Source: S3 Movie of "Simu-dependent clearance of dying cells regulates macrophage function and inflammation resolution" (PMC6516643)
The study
The authors image macrophages in living Drosophila embryos and alter the amount of apoptosis or its clearance, to ask how dying cells affect macrophage behaviour. Simu is a cell-surface receptor of macrophages and glia, already known from earlier work to bind phosphatidylserine and act in apoptotic cell clearance.

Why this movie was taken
To image apoptosis and the developmental dispersal of macrophages at the same time. Left panel: control embryo. Right panel: simu mutant embryo (simu2 loss-of-function allele). Macrophages carry srp-3x-mCherry (purple). GC3ai, a GFP variant activated by caspases, is expressed throughout the embryo with da-GAL4 and marks apoptotic cells and their fragments (green). Ventral views from early stage 12 onwards, with each embryo lying diagonally so that more of it fits in the field. The printed clock runs from 0 to 180 min over 61 frames, so about 3 min per frame if evenly spaced. Scale bar 20 µm.

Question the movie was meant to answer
Where are the macrophages and the caspase-positive cells over time, how do they relate to each other, and does this differ between control and simu mutant embryos?

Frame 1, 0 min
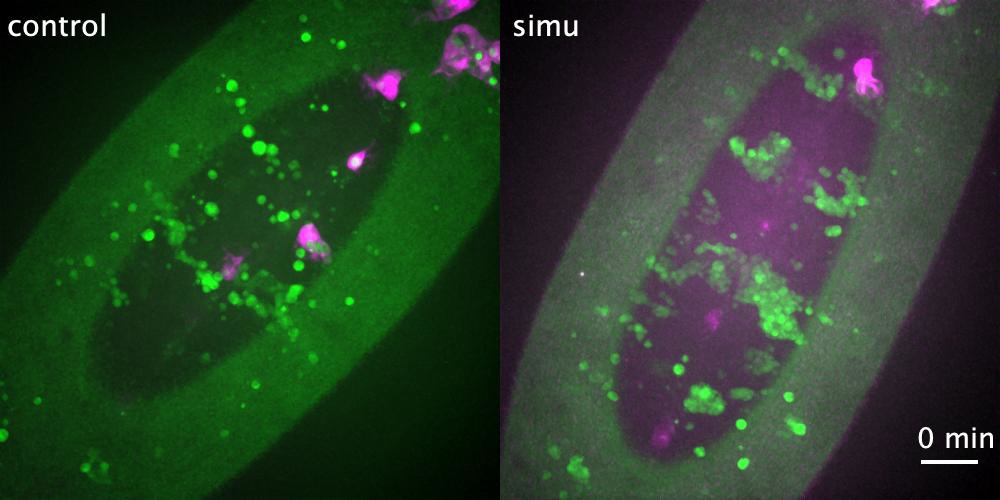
Macrophages in the fly embryo arise in the head mesoderm and, as known from other work, spread along the ventral side between the epidermis and the developing nerve cord as development proceeds. The same region produces many apoptotic cells, which macrophages and glia engulf. Simu binds phosphatidylserine exposed on dying cells, so its loss should leave more corpses uncleared. The experiment can then ask whether that altered corpse load changes how macrophages disperse.

At early stage 12, dispersal has barely begun in this field. In the control, macrophages gather at one end, presumably nearest the head, while a few isolated cells lie further along the ventral side. Several overlap GC3ai-positive material: one has a bright core and another holds rounded bodies within its mCherry-labelled outline, consistent with engulfed corpses. Most caspase-positive bodies, however, lie away from any macrophage, so apoptosis here runs ahead of macrophage arrival.

The simu mutant has one bright macrophage near the same end and a few faint mCherry spots, which are hard to identify against its higher background. Its apoptotic bodies form larger clumps than the control's more scattered ones. With so few macrophages present, this could reflect defective clearance by glia, but one embryo per genotype cannot exclude ordinary variation or slight differences in stage or depth.

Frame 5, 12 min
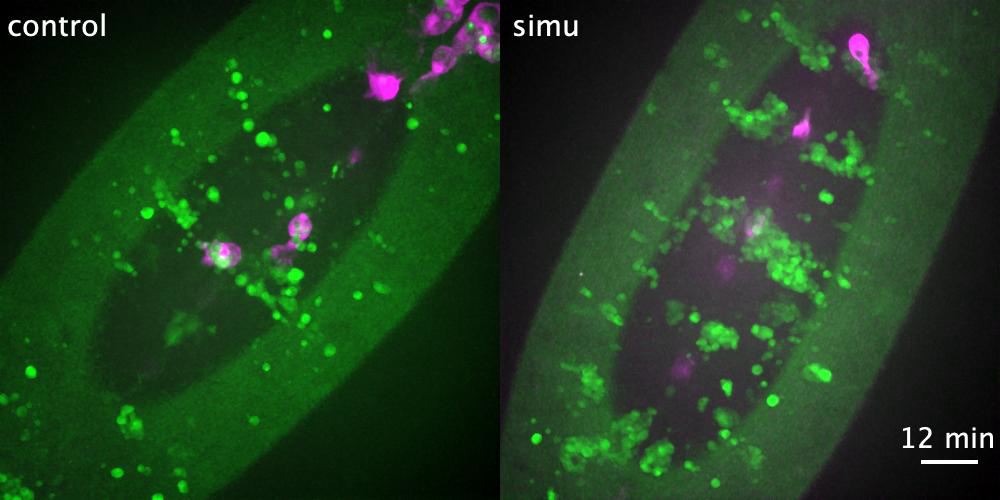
In the control, macrophages already among the corpses are actively handling debris. One dim cell, now brighter and rounder beside the caspase-positive band, encloses a bright GC3ai-positive body, consistent with uptake. Its neighbour, corpse material inside, sends a process into the same debris. At the head end, another macrophage stretches a process trunkward, probably the start of advance. The isolated cell with the bright core fades within one frame, most likely by leaving the focal plane.

In the simu mutant, the leading macrophage changes shape but gains no ground relative to nearby clumps. Two others come into view, one first as a thin process, the other at the edge of the largest clump. That contact shows simu mutant macrophages can reach corpses, but not whether they engulf them.

Both embryos' tissue moves headward, as expected if the germ band is retracting. In the mutant the clumps shift 10–22 µm, most at the rear and at a steady pace. In the control, rear debris shifts about 20 µm and the rest 4–7 µm, slowing markedly, so the control is probably further on in retraction.

The mutant's faint midline mCherry spots shift with this tissue, so they are probably not migrating macrophages.

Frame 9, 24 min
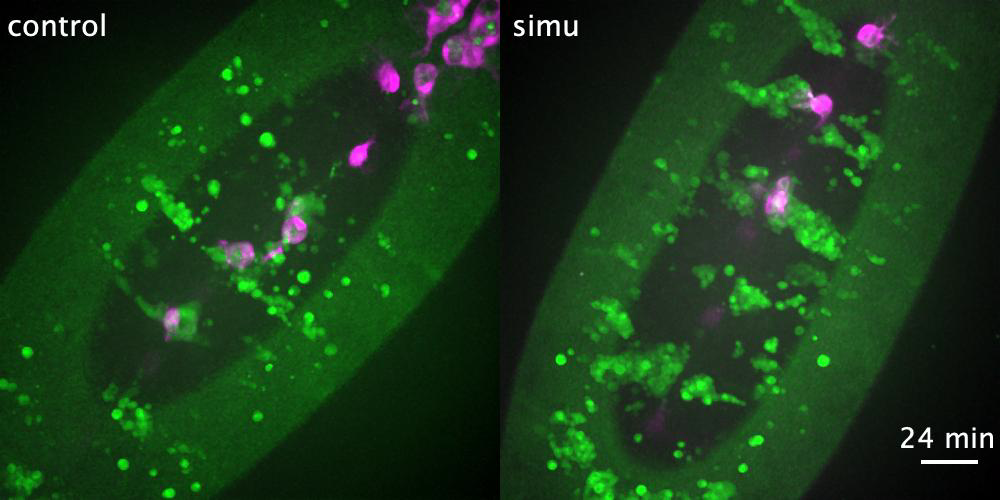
In the control, macrophages are reaching debris further along the trunk. One appears first as a thin process and then as a cell body against the rearmost midline clump without visibly crossing the gap, so it probably rises from deeper tissue. Between the head group and the feeding pair, a sliver rounds up where the isolated cell faded at 12 min, so that cell has probably just returned to focus. A feeding cell's bright GC3ai core dims within its mCherry outline, which may reflect digestion or acid quenching of the GFP; GC3ai is known to lose fluorescence inside phagosomes (PMC7612538).

In the simu mutant, the second macrophage now sends processes into a clump, and the third overlaps GC3ai material, at one point as a ring around it, so uptake may still occur. Yet all three mostly ride with the tissue, and the clumps persist.

That drift is graded: clumps shift headward roughly 8 µm near the head but 25 µm or more at the rear, so the tissue is shortening, probably by germ band retraction, rather than the whole embryo moving. The control's own headward flow has died away by about 15 min, so the mutant is probably the younger embryo, which could contribute to the control's wider macrophage spread.

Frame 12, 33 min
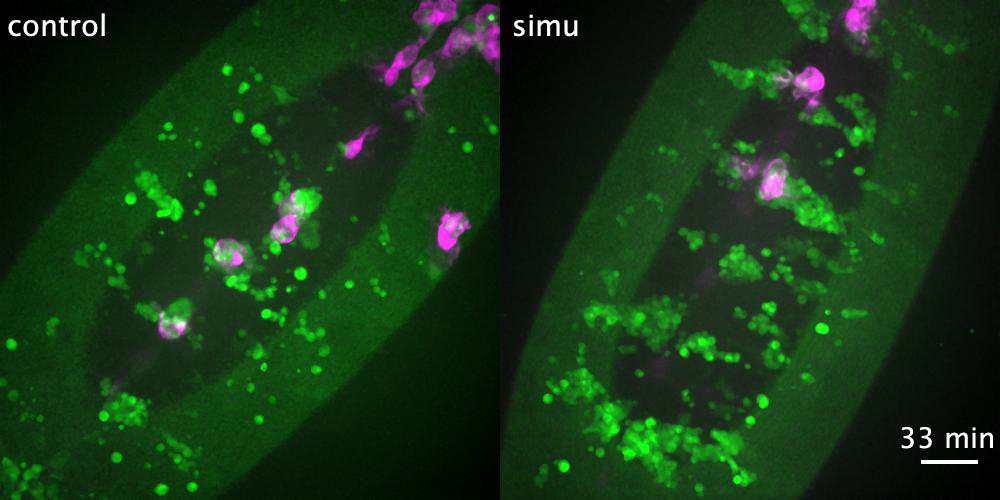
In the control, feeding macrophages stay with their corpses while the head group extends trunkward. The rearmost midline cell and one of the paired cells round up around GC3ai-positive bodies, as expected when corpses fill phagosomes. The other paired cell draws in its process but remains against the debris. At the head, a leading cell stretches into a spindle, whereas the isolated cell behind the gap thins, then elongates again without clear advance. A macrophage appears laterally as a sliver and broadens within about 3 min, so it probably rose into focus, perhaps from a lateral population.

In the simu mutant, the second macrophage keeps its forked process in the same clump, and the third again outlines GC3ai-positive material. A patch of mCherry strengthens beside it among debris, perhaps a fourth macrophage. Headward tissue movement continues, about 7 µm near the head and 16 µm at the rear, carrying a large corpse-rich band into view with no bright macrophage in it. This rear accumulation is tissue transport, so it cannot be read as new death.

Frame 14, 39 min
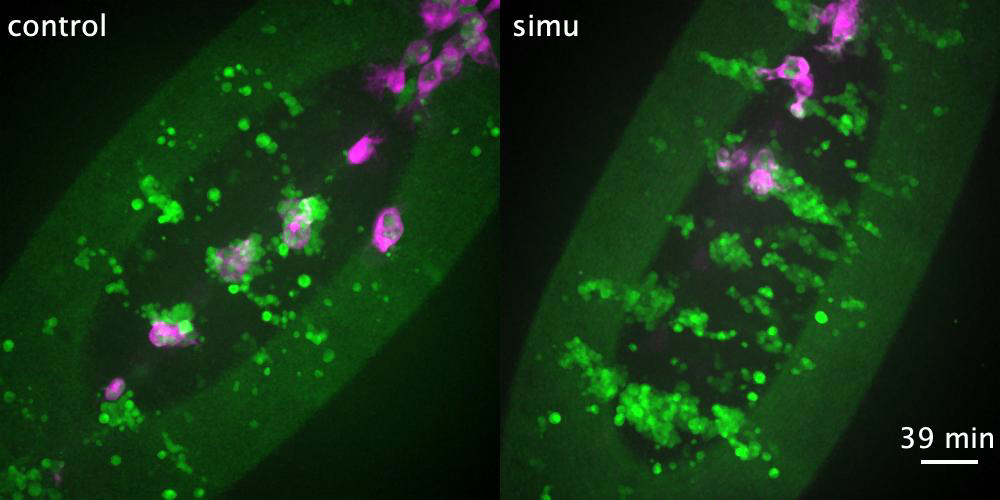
In the control, the lateral macrophage migrates actively toward the midline, covering about 20 µm in 6 min while nearby corpses barely move, so tissue flow cannot explain it. Another macrophage comes into view beside the rearmost clump without a visible approach, probably rising from deeper tissue. The paired feeding cells spread over their debris, their mCherry dimmer and broken up by GC3ai-positive bodies, as expected if several corpses are being enclosed. The isolated cell shortens without advancing, and the head group's leading edge broadens.

In the simu mutant, the second macrophage extends a trunkward process ending in overlapping mCherry and GC3ai beside another clump, a gain of only about 5 µm relative to the tissue. The suspected fourth cell now outlines rounded debris, which strengthens its identification as a macrophage and suggests uptake. The rear band moves headward another 11 µm or so, slower in the second half, perhaps as germ band retraction nears its end. Its corpses persist without a bright macrophage among them.

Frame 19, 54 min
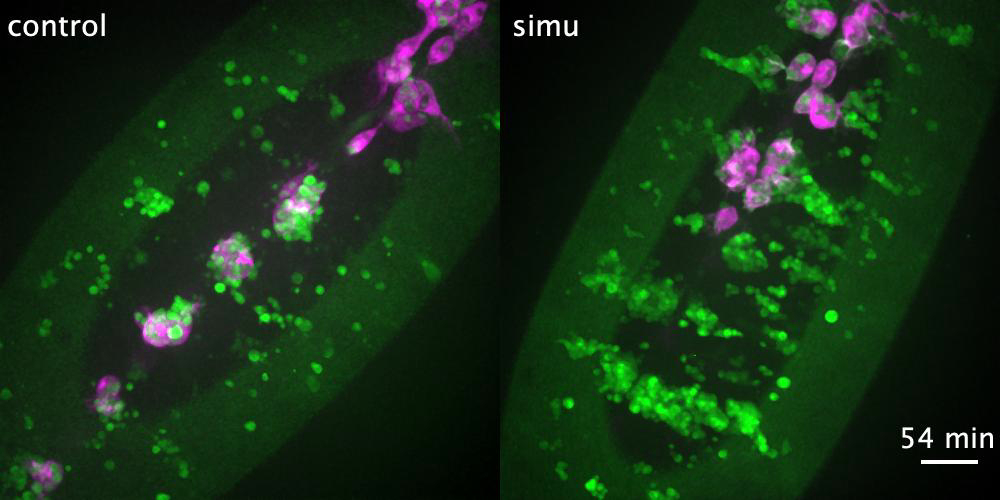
In the control, macrophages now form a spaced row along the ventral midline, each settled on debris. The rearmost cell takes on GC3ai-positive contents as the clump beneath it shrinks, consistent with clearance. Beyond it, a former sliver becomes a corpse-laden cell, probably rising into focus. The lateral macrophage stretches a long rearward process, then withdraws it within about 3 min, rounds up headward and is no longer distinct; it either joined the head group or left focus. That group spreads trunkward, nearly reaching the isolated cell.

In the simu mutant, tissue flow has almost stopped, supporting the end of germ band retraction, while macrophages accumulate among anterior corpses. The second macrophage's process gives way to a rounded body at its tip, then more cells gather there. The cluster below swells with GC3ai-positive bodies, strengthening the case that uptake can occur without Simu. A new cell emerges just behind and contacts a small clump, yet the rear band remains without a bright macrophage.

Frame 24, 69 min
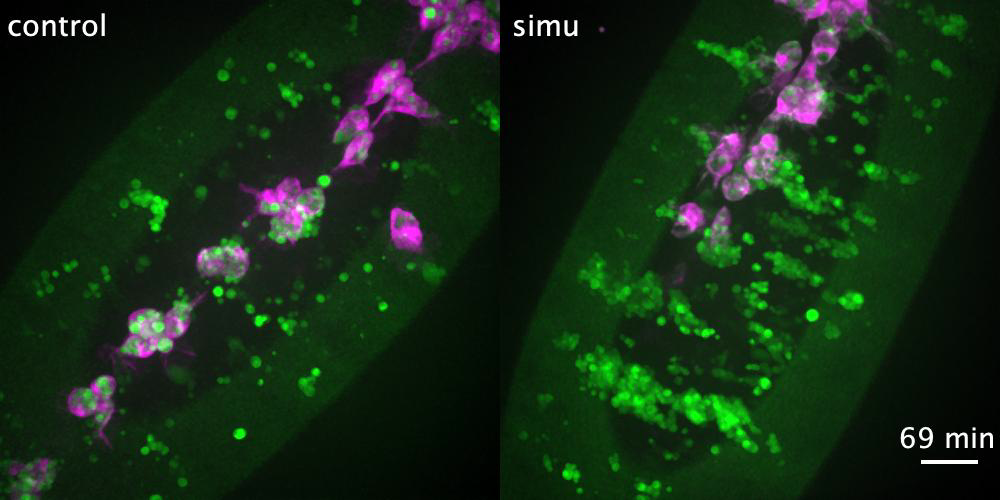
In the control, macrophages split into two behaviours: cells packed with corpses stay put, while a nearly corpse-free one migrates. That cell leaves the side of the head group and travels about 35 µm in 9 min, trunkward then toward the midline, passing scattered corpses without stopping. The contrast suggests that engulfment holds macrophages in place, though it could also reflect different routes. Along the midline, the head group closes on the formerly isolated cell, which still hardly advances. An elongated, evenly GC3ai-positive body lies between them from 57 min, probably a whole cell with active caspases; by 69 min a macrophage holds GC3ai-positive material there, so it has probably been taken up. A second macrophage becomes distinct on the clump just ahead and extends processes, and the next clump compacts within an mCherry outline, consistent with continued uptake. The rearmost cells also put out processes while loaded.

In the simu mutant, macrophages bunch and reshape among anterior corpses. A spindle-shaped cell overlaps the small clump behind the group, yet the front gains only about 5 µm. A faint mCherry patch beyond it may be another cell surfacing. The rear band persists, still without a bright macrophage.

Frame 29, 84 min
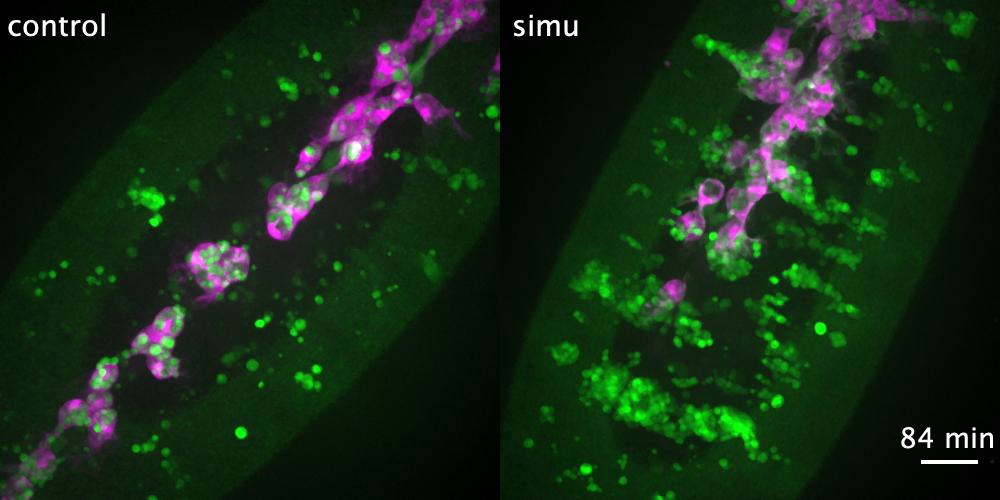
In the control, macrophages link the midline clumps into an almost continuous file by 75 min, then let it open again, as cells pass between neighbouring corpse-rich sites. A head-group cell stretches trunkward and by 75 min touches the clump ahead, then shortens while others close up behind. From that clump, a macrophage carrying GC3ai-positive material moves about 10 µm to the next and merges into its compact mass. Engulfment therefore does not simply immobilise cells, which weakens my earlier contrast. Rear cells spread from their clump and connect with those beyond, but by 84 min gaps of about 3–9 µm break the file, so these links are brief. By 81 min an evenly GC3ai-positive, elongated body shows faintly between head-group macrophages, probably another whole cell activating caspases. The migrating lateral cell continues trunkward, turns away from the midline and fades by 78 min, probably leaving focus.

In the simu mutant, the faint patch ahead of the front becomes a distinct macrophage beside a mid-trunk clump. It strengthens almost in place, so it probably surfaced rather than crawled there, and then barely advances. Anterior cells draw together into a chain and spread onto nearby corpses, while the rear band persists without a bright macrophage.

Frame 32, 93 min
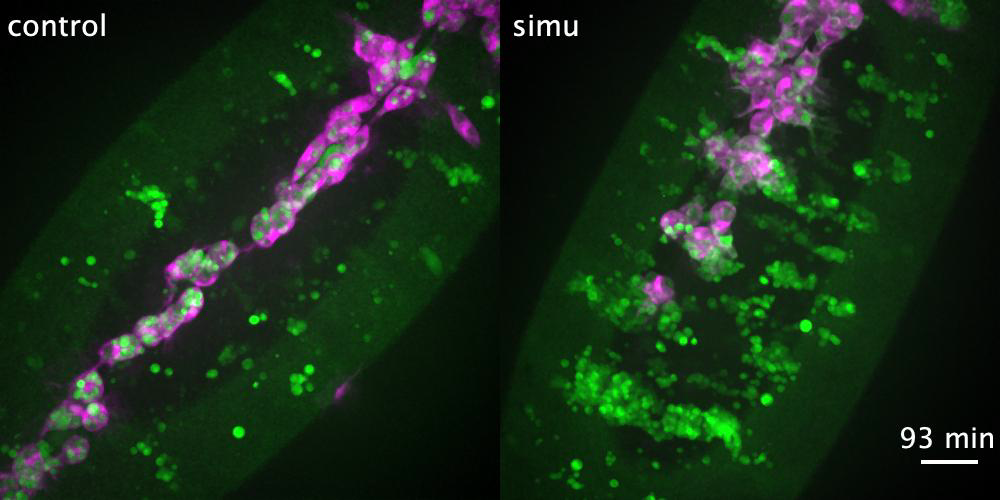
In the control, corpse-laden macrophages redistribute along the midline, turning separate clumps back into a nearly continuous file. The compact mid-trunk mass stretches by 87 min toward the group ahead, then extends rearward as the next clump spreads out to meet it, closing that gap by 93 min. Most of these cells still hold GC3ai-positive bodies, further evidence that a corpse load permits movement. Between macrophages at the front of the file, the evenly GC3ai-positive body lengthens and roughly doubles in brightness, as expected if caspase activity is rising in a cell that is still whole; a second one brightens within the head group. Beside that group, a spindle-shaped macrophage breaks contact with the midline and travels about 14 µm laterally. A thin mCherry-positive sliver, perhaps another macrophage, appears at the lateral edge further back.

In the simu mutant, the anterior chain instead breaks into clusters centred on debris. A bridging cell retracts from the group behind it and rounds up, joining neighbours on the front clump. Several cells contain large dim compartments, possibly vacuoles with digested or unlabelled cargo. The lone leading cell reshapes almost in place, and the rear corpse band remains without a visible macrophage.

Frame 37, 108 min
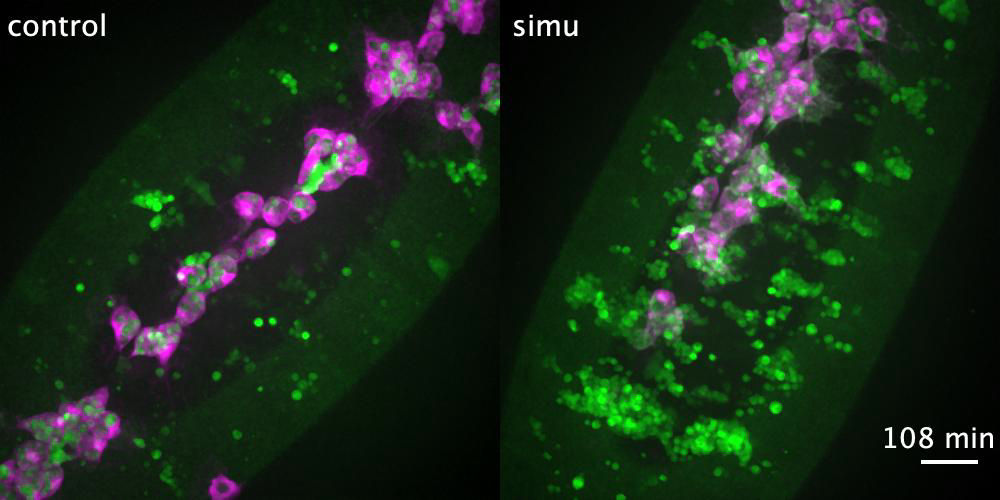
Control macrophages are now both meeting new apoptosis and redistributing. By 99 min, a wedge-shaped, evenly GC3ai-positive body appears in the mid-trunk gap, probably a whole cell with newly active caspases rather than an old fragment. It brightens, a macrophage overlaps it by 105 min, and by 108 min macrophages occupy the site with no distinct wedge left, consistent with rapid uptake. The older whole-cell body at the front of the file, brightening since 81 min, broadens and then becomes tightly surrounded by macrophages. The one in the head group breaks into round bodies among macrophages by 102 min, so these deaths are out of step. The file then breaks apart, with gaps opening behind the head group and before the rear cluster, so those links were transient. The lateral sliver proves to be a macrophage: from 99 min it migrates rearward about 40 µm in 9 min, showing little GC3ai-positive material.

In simu mutants, anterior clusters rejoin by 99 min as cells bridge them, but the front hardly advances. The lone leading cell spreads several micrometres into adjacent debris, and the rear corpse band remains without a visible macrophage.

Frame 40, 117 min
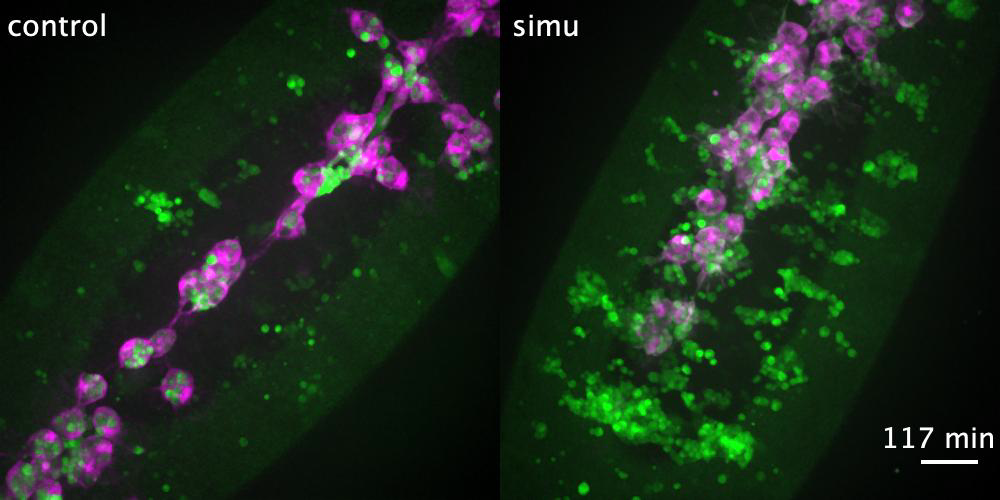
Control macrophages work on a dying cell that is breaking up. The forward, evenly GC3ai-positive body, tightly surrounded at 108 min, becomes lobed by 111 min, as expected when an apoptotic cell blebs. Macrophages open around it but keep contact at both ends, and much of it remains at 117 min, so encirclement did not mean rapid uptake here. Just ahead, cells bridge the gap to the head group by 111 min, and a dimmer, elongated GC3ai-positive body becomes clear between them, possibly another cell activating caspases. Behind, the file fragments by 114 min, then corpse-laden cells partly relink through thin processes. Rear cells disperse, one toward the rear cluster and another off the midline; both carry corpse material.

In the simu mutant, the anterior clusters pack into a more continuous file. The lone leading macrophage broadens into what may be two vacuolated cells, gaining only several micrometres, while the rear corpse band persists without macrophages.

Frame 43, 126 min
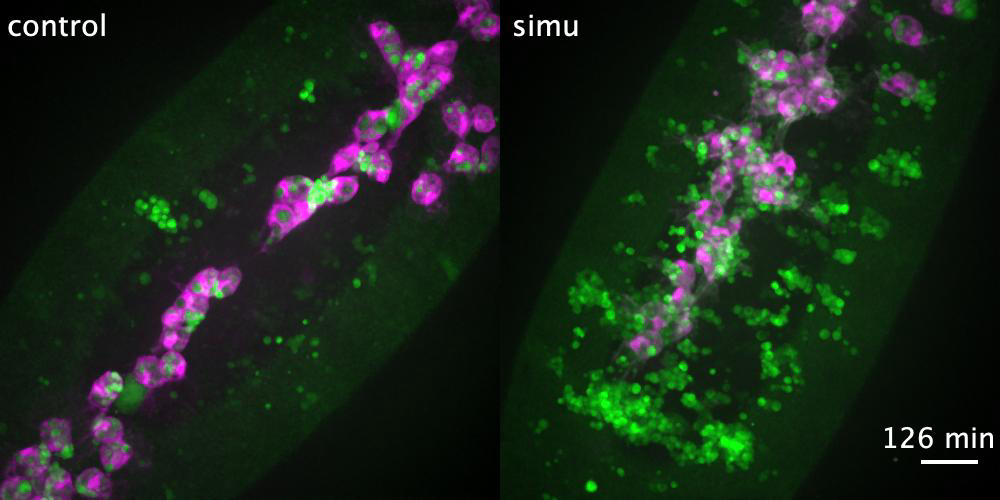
Control macrophages are gathering around a fresh death. A large, evenly GC3ai-positive body appears faintly at 120 min in the gap before the rear cluster and brightens by 126 min, suggesting rising caspase activity in a whole cell. Corpse-laden macrophages flank it by then: the off-midline cell has rejoined the file ahead, and others spread from the rear cluster. This fits attraction to a dying cell, but ordinary redistribution could also bring them there. The file breaks mid-trunk at 123 min as a stretched process parts, and the mass behind unpacks into a line. Further forward, the lobed corpse becomes a compact group of round bodies gripped by macrophages, consistent with fragmentation and piecemeal uptake.

In the simu mutant, macrophages bridge the gap to the leading pair, which sends a thin process nearly to the rear corpse band. Another macrophage moves laterally about 10 µm between 120 and 123 min onto a clump, so these cells can still migrate and contact debris, although most corpses remain.

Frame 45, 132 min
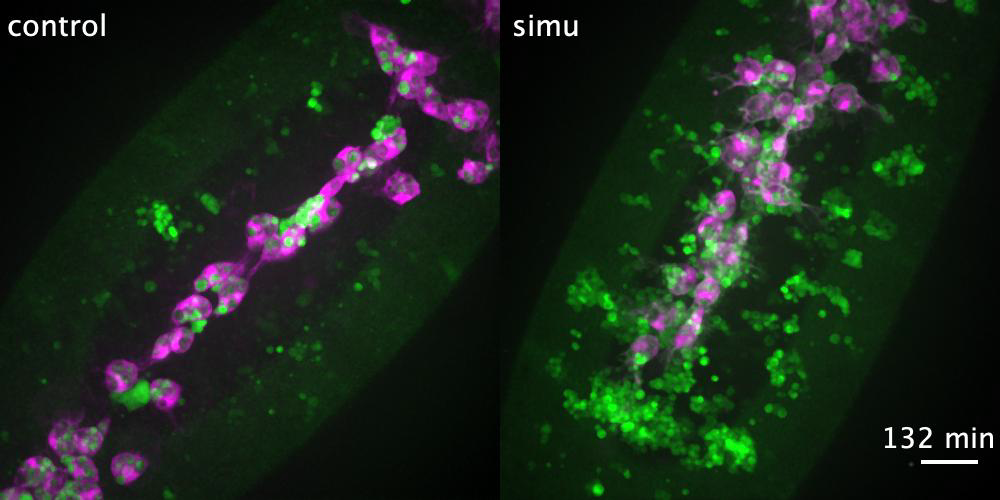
Control macrophages are dividing up newly dead cells and re-forming links between corpse sites. The dim, elongated GC3ai-positive body beside the head group breaks into a cluster of round bodies by 129 min, supporting my guess that it was a dying cell. By 132 min macrophages hold that cluster at the front of the midline file, while the head group has parted from them and connected with lateral macrophages. Further back, a thin process bridges the mid-trunk gap by 129 min and persists. The compact corpse group draws out along the file, perhaps pulled between neighbouring phagocytes. At the rear, two macrophages come to lie on opposite sides of the fresh dying cell, which turns from rounded to irregular, probably blebbing, but is not yet engulfed.

In the simu mutant, macrophages spread into more distinct, vacuolated cells with lateral processes. The leading cell's body hardly advances, though its process now reaches about the edge of the rear band, which remains uncleared.

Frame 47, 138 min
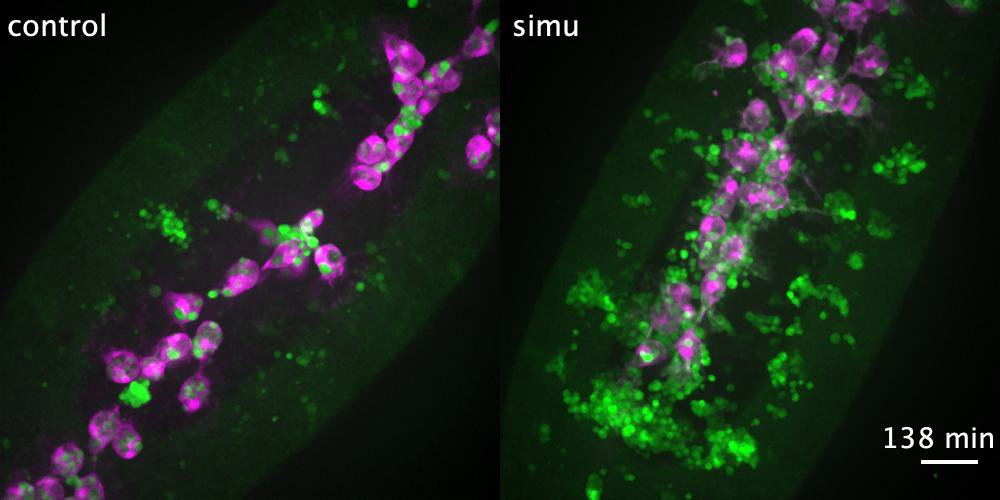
Control macrophages let go of one another again and regroup around shared corpses. The file parts by 135 min between the head-end corpse cluster and the mid-trunk corpse group. The cells ahead draw together and join the head group by 138 min, while a gap of about 20 µm remains behind them. The mid-trunk corpse group loosens into round bodies as its macrophages splay outward. One sends a thin process toward small lateral debris, consistent with a search for new cargo, and another rounds up on the opposite side. At the rear, the fresh dying cell becomes lobed and smaller, as expected from blebbing. One flanking macrophage moves about 10 µm away while others approach, so proximity alone does not commit a macrophage to engulfment.

In the simu mutant, the leading cell barely advances but now encloses a bright GC3ai-positive body, again suggesting uptake. From 135 min its fine processes run into the rear band, the first macrophage contact seen there, while others reach toward lateral clumps. The band itself persists, so touching corpses does not remove them quickly.

